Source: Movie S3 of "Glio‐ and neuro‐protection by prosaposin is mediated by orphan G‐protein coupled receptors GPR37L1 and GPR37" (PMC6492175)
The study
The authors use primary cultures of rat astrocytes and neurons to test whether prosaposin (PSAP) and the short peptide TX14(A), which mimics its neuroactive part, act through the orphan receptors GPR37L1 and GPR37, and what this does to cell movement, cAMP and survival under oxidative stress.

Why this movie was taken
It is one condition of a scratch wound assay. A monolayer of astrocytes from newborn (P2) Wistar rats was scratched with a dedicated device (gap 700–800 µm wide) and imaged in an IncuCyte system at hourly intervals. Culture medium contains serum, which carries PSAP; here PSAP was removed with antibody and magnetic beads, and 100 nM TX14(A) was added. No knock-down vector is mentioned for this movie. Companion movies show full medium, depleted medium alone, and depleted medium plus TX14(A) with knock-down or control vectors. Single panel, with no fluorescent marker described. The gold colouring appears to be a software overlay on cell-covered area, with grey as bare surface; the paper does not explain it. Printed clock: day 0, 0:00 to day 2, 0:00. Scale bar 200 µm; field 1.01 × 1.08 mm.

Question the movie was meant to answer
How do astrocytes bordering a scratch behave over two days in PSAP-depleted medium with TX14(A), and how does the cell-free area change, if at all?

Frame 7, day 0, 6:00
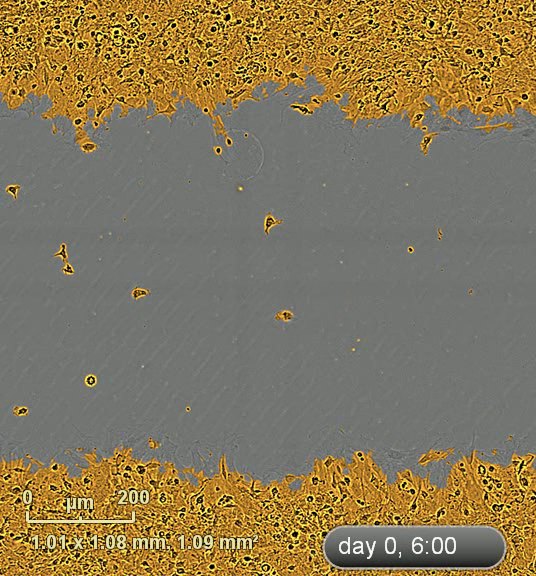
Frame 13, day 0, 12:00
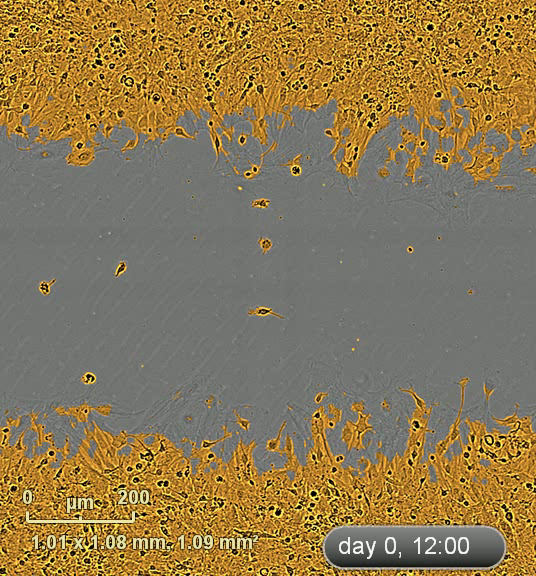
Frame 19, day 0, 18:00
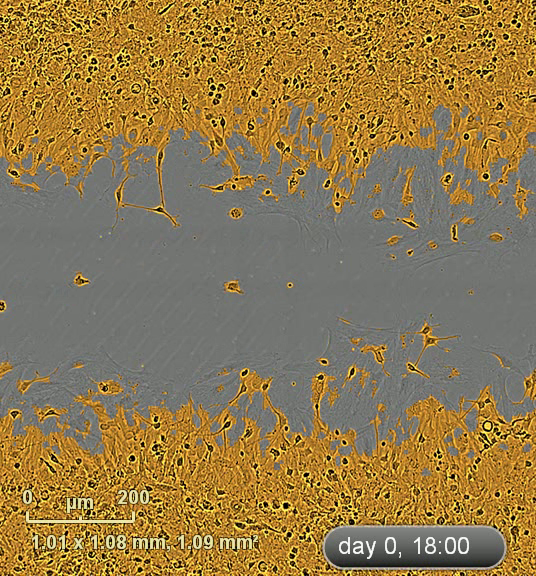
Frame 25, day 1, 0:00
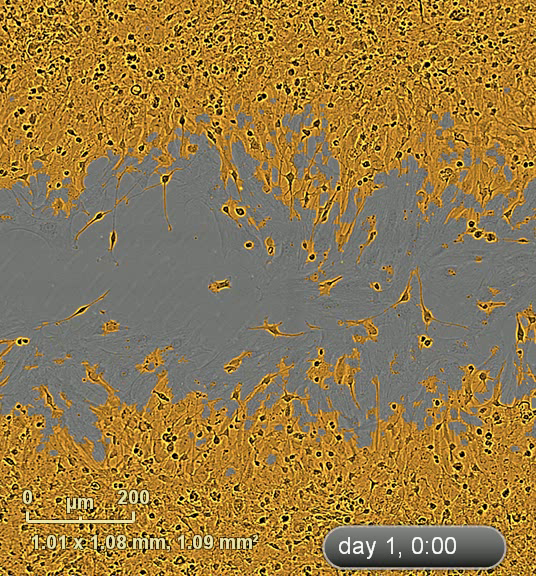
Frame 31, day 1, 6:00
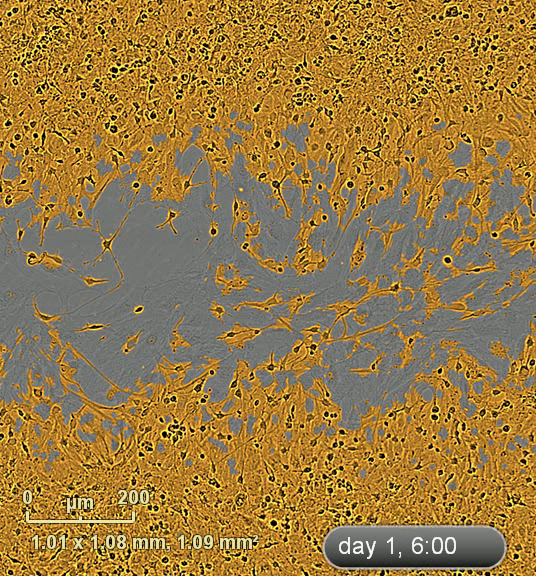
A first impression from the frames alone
Closure has two separable steps: thin lamellae cover the ground many hours before thicker cell bodies fill it. Frames: from 6:00 textured, very thin lamellae lie ahead of the overlay. By day 1, 0:00 they bridge almost half the wound, while the overlay still reports a wide gap; the bridge becomes counted cover mainly after day 1, 10:00. My notes on the companion fields say that depleted medium alone also lays down lamellae, more slowly, yet keeps a large uncounted gap. Inference: losing PSAP signalling may hit filling by cell bodies (translocation, thickening or supply) more than lamellar spreading, and a confluence score merges the two.

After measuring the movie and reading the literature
Thin cells cover scratch wounds before being counted
In all five movies (one well each) very flat cells spread over the scratch before the software overlay counts the ground as covered, and in the two wells lacking prosaposin signalling a wound that the overlay shows as 13–27% filled at two days is about one-third to five-sixths covered by thin cells, depending on the well and the threshold, although that spreading is itself at least two-fold slower.

Nuclear density in the wound, cell height and replicates are missing, so the mechanism below is untested; my attempt to count nuclei failed.

When a sheet of astrocytes is scratched, the cells that first enter the gap are extremely flat. In this movie they cover the ground before the gold overlay counts it. At 24 h the overlay fills 54% of the original wound while a texture mask finds 83% covered; half-cover comes at 15 h by the mask and 24 h by the overlay. The lag is about 3 h near the margin and 8 h further in. Enlargements show edges, fibres and dim nuclei in the grey layer in 4 of 4 movies enlarged. The observation is real, but the layer contains whole flat cells, not merely lamellae awaiting their bodies.

The same order occurs in all 5 movies, one well each. Full medium, TX14(A) and control vector behave alike. Depleted medium alone and receptor knock-down do not: after 48 h the overlay gives 27% and 13%, yet fixed-threshold masks give 63–86% and 33–65%. The range is wide because thin cells border on invisibility.

Is everything simply slower? Cover is slowed two- to three-fold in depleted medium, overlay filling about four-fold. At 50% cover, gold is 0.34–0.36 in 3 of 3 competent wells and 0.19 and 0.12 in the 2 deficient ones. Ground newly covered at 12–24 h turns gold within 12 h in 70–77%, 48% and 30% of pixels. But several measurements pull the other way. Spreading is not spared. The gap narrows at the strictest threshold (0.18 against 0.23–0.25 at 30% cover). Ground covered early in depleted medium turns gold as promptly at first as in full medium. The intact monolayer also dims more in both deficient wells, so part of the effect may be optical. The simplest inference is that fewer cells arrive and spread widely, while the overlay responds to crowding; an effect on thickness or a second cell type is not excluded.

The paper reports relative wound density and calls the effect motility. Its 25% for depleted medium matches the overlay, and its blue mask fills that wound at 48 h; its knock-down value, about 30%, does not match this movie. That scratch segmentation loses thin, fully spread edges is known, as are the difficulty of thin astrocytes and the mixed nature of wound density. This is a new case of a known measurement problem. The paper's direction of effect stands; in these two wells the ground is less empty than the overlay suggests.

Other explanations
1. Sparse supply plus a nonlinear threshold (favoured mechanism, about 55%): fewer cells arrive, each spreads more, so cover saturates early and gold late. Needs no second PSAP-controlled step. Untested, since nuclear counts failed.
2. PSAP signalling separately controls thickness, contraction or shape (about 20%). For: lower gold at equal cover in 2 of 2 deficient wells, and larger fall of monolayer contrast in both. Against: early PDM ground turns gold as promptly as in full medium at first. No height or density measurement.
3. Different cell types (about 10%): refractile process-bearing cells ride over flat astrocytes. Such cells are visible; no marker identifies them.
4. Optics or culture dimming (about 15%; more for knock-down): thin-layer texture at 24 h is similar in PDM (6.6) and competent wells (6.2–6.7), but lower in knock-down (5.3), and at 48 h it is 6.9 in PDM against 8.1–8.8.
5. Plastic pattern, debris or compression read as cells: excluded for most of the area by low cover at 1 h, an advancing front and visible edges and nuclei; it contributes some error in PDM, which starts with more background.

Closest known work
Nearest: PMC7991799, opened in part. Scratch-assay segmentation errors appear mainly 15 h or more after scratching, when edge cells "spread completely, and the wound margin became dim", and lower coefficients are advised for thin lamella. Same measurement problem; other cell types and microtubule drugs. Left as new: rat astrocytes, and a bias that is larger in the 2 PSAP-signalling-deficient wells than in the 3 competent ones.
PMC3866173, opened in part: human hNT astrocytes are "very large, thin" and hard to segment in phase contrast. Same cause; a method paper.
PMC4506581, opened in part: relative wound density does not separate the processes that close a wound; an automatically detected edge lies at about 2% of carrying density. Same warning; PC-3 cells.
PMC2825248, opened in part: PSAP knock-down reduces spreading, protrusion and migration of prostate cancer cells. Related; here flat spread cells persist with less PSAP signalling, though slower to cover ground.
PMC7516198, seen only in search lists, not opened: single-cell metrics for scratch assays.
Searches 23, 24, 28, 32 and 36 listed no paper with this split for PSAP/GPR37L1/GPR37; the search covers titles and abstracts only.

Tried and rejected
Automatic counting of dim nuclei: missed most nuclei visible by eye and varied several-fold with threshold. Its raw numbers were higher per thin area in PDM (111–157/mm2 at the loosest setting) than in competent wells (30–67), which, if anything, goes against sparse supply; not trusted either way.
The loose 90th-percentile texture threshold gave 11–13% total cover at 1 h, so stricter and fixed thresholds were preferred.
Equal stretching of both steps was tested by comparing gold at equal cover: it did not fit, but the discrepancy shrinks at threshold 6 and early PDM ground is no slower at first.
Median lags near 960–977 in a check mean "never turned gold within the movie".

